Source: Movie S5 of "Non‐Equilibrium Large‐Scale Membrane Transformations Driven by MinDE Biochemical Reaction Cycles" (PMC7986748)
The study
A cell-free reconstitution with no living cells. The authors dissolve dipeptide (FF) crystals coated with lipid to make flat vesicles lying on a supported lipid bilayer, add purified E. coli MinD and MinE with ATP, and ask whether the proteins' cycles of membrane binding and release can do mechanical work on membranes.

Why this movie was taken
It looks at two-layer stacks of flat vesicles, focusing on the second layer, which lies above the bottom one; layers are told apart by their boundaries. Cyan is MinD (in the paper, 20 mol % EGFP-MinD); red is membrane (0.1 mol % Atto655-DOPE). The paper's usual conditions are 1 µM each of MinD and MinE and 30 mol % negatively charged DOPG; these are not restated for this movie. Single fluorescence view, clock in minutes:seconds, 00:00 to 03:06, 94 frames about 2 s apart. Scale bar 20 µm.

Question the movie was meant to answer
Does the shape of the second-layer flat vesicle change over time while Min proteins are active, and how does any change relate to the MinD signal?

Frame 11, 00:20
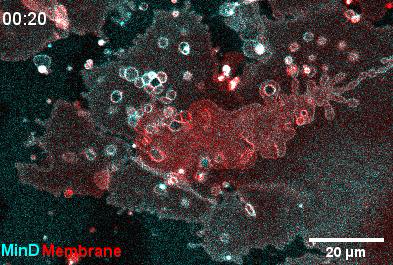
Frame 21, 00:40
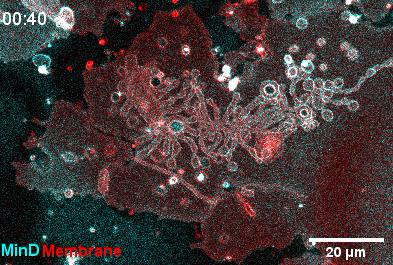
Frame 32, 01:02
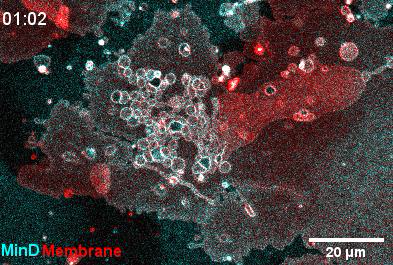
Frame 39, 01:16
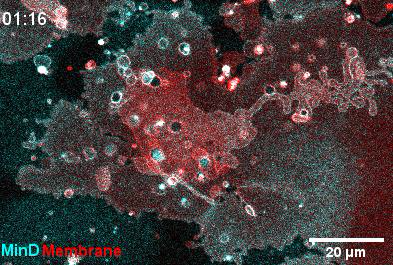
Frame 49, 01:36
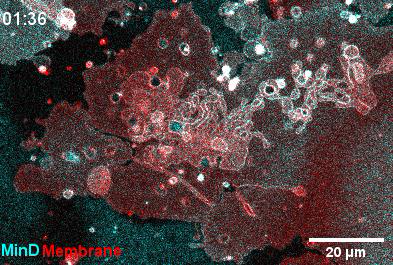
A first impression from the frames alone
Stacked membranes cycle nearly in step while neighbouring sheets in the same plane keep another phase. Seen: the upper membrane and the sheet beneath it lose and regain MinD within a few seconds of each other, near 01:08, 01:48-02:06 and 02:54. The sheet across a boundary carries a band at a different phase. Established: MinD and MinE exchange with solution, so nearby surfaces can be coupled without touching. Inference: the thin gap between layers may couple them more strongly than lateral exchange couples edges. The overlaid signal from two layers could also make apparent synchrony, which is why this needs z-resolution.

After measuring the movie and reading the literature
Stacked membranes share one protein wave locally
In one stack in one movie, the upper membrane sheet gains and loses MinD within a few seconds of the sheet beneath it, but no more tightly than neighbouring spots on a single sheet do, and the supposedly separate sheet beside it shows no clear seam and looks like the same bottom sheet crossed by a slow wave.

First, the limits. The decisive test, imaging each layer separately in depth with its own dye, cannot be run. This is one stack in one movie, and none of five other movies can test it.

MinD and MinE bind and leave membranes in waves, and here they cross a flat vesicle lying on another. The first reader saw the upper and lower sheets lose and regain MinD almost together while a sheet to the lower right kept another rhythm, and suggested that the thin gap couples stacked membranes especially strongly.

The near-synchrony is real. The upper sheet retracts into tubules every cycle, so bare bottom sheet can be measured beside it and the upper sheet's MinD estimated by subtraction. In 37 of 46 well-fitted windows (75 in all) they agree within 6 s of a ~50 s cycle, median 3.4 s against 7.1 s when shuffled. Without that fit cut-off 66 of 81 windows agree and 15 do not. Synthetic movies return imposed lags within about 1.5 s.

The lower-right rhythm is also real, releasing MinD 6-42 s before the stack depending on place, in three of three cycles. But three of three profiles show no seam there, while two known seams stand out; a slight membrane rise on two leaves a faint edge possible. The phase difference builds up gradually, as a wave travelling along one sheet.

That removes the support for specially strong vertical coupling. On bare bottom sheet, points 2-3.5 um apart differ by 1.2 s and points 3.5-6 um apart by 3.3 s; the stacked layers, compared over 2.9 um, differ by 3.4 s. Stacking is no tighter than ordinary neighbourhood, though the stacked estimate is noisier. 

A locally shared wave accounts for this; its route through the solution is inferred, not tested. Three measurements go against one smooth wave field: steps of 8-22 s at three of four edges with bare bilayer, poorly fitted; regional best periods from 43 to 61 s; and a 15 s step over 6 um at the stack's lower edge, where the bottom oscillation weakens. The upper edge shows almost no step. A wave defect resting there by chance is the simpler reading; pinning by the stack is not excluded.

Synchrony of nearby membranes through shared solution is already published: facing membranes run in phase at 10 um and decouple by about 50 um (PMC8175580). What is left as new is only that one deformable stack behaves as that work predicts. The source paper shows this movie's frames in Figure S6 and, in the parts I read, gives no timing between layers.

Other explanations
1. Pure overlay artefact (bottom shows through): against, the subtracted upper-layer excess itself cycles strongly and tubules are bright beside dimmer gaps. The decisive test, z-resolved two-dye imaging, cannot be run. About 5 %. 
2. Specifically strong coupling through the thin gap (the candidate's inference): for, locking is real, and at the lower edge phase steps 14.8 s over 6 um, against 6.1 s over 6 um inside the sheet, where bottom amplitude falls from ~24 to ~4-6 on 4 of 4 lines. Against, stacked lags are no tighter than in-plane lags and 1 of the 2 stack edges tested, the upper, shows almost no step (0.8 s over 4.6 um). About 10 %. 
3. Curvature or tubulation sets MinD timing: against, bare flat bottom sheet cycles with similar timing. About 2 %. 
4. A real sheet boundary separates the lower right: against, no seam peak on 3 of 3 profiles while 2 known seams are detected; for, a 5-15 % membrane rise on 2 of 3 profiles, and a seam under permanent tubules would be missed. About 8 %; it would leave the synchrony result unchanged.

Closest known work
PMC8175580 (opened): MinDE on two facing membranes; in phase at 10 um bulk height, mixed in-phase and antiphase at 21-30 um, desynchronised by 51 um. Same: nearby surfaces synchronise through shared solution. Differs: rigid chambers, gaps of 10 um and more in the synchrony assay. Left as new: only that one deformable stack, with a far smaller gap, also runs nearly in phase; this is what that paper would predict. PMC7986748 (source, opened): same movie, no inter-layer timing found. PMC6117030, PMC9177070, PMC8155659 (search abstracts only): Min geometry and wave modes, no stacked layers mentioned. The source's ref 6 (quoted; not opened) reports Min proteins propagating across GUVs on supported bilayers.

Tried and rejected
Whole-region averages and single-pixel sinusoid maps mix layers and cannot answer the question; replaced by covered/uncovered subtraction. Masked bottom-only phase maps lack uncovered samples under the core of the stack, so the bottom phase there is unmeasured and U comes from gaps and margins. 29 of 75 windows failed the fit cut-off and are excluded from the main count; without such a cut-off 15 of 81 fall outside 6 s. Sheet/bare-bilayer edges gave steps of 22, 8, 17 and 1 s with mostly poor fits; they speak against a fully continuous wave but are too weak to build on. Not runnable: z-stacks, layer-specific dyes, flow, crowding, varied spacing.

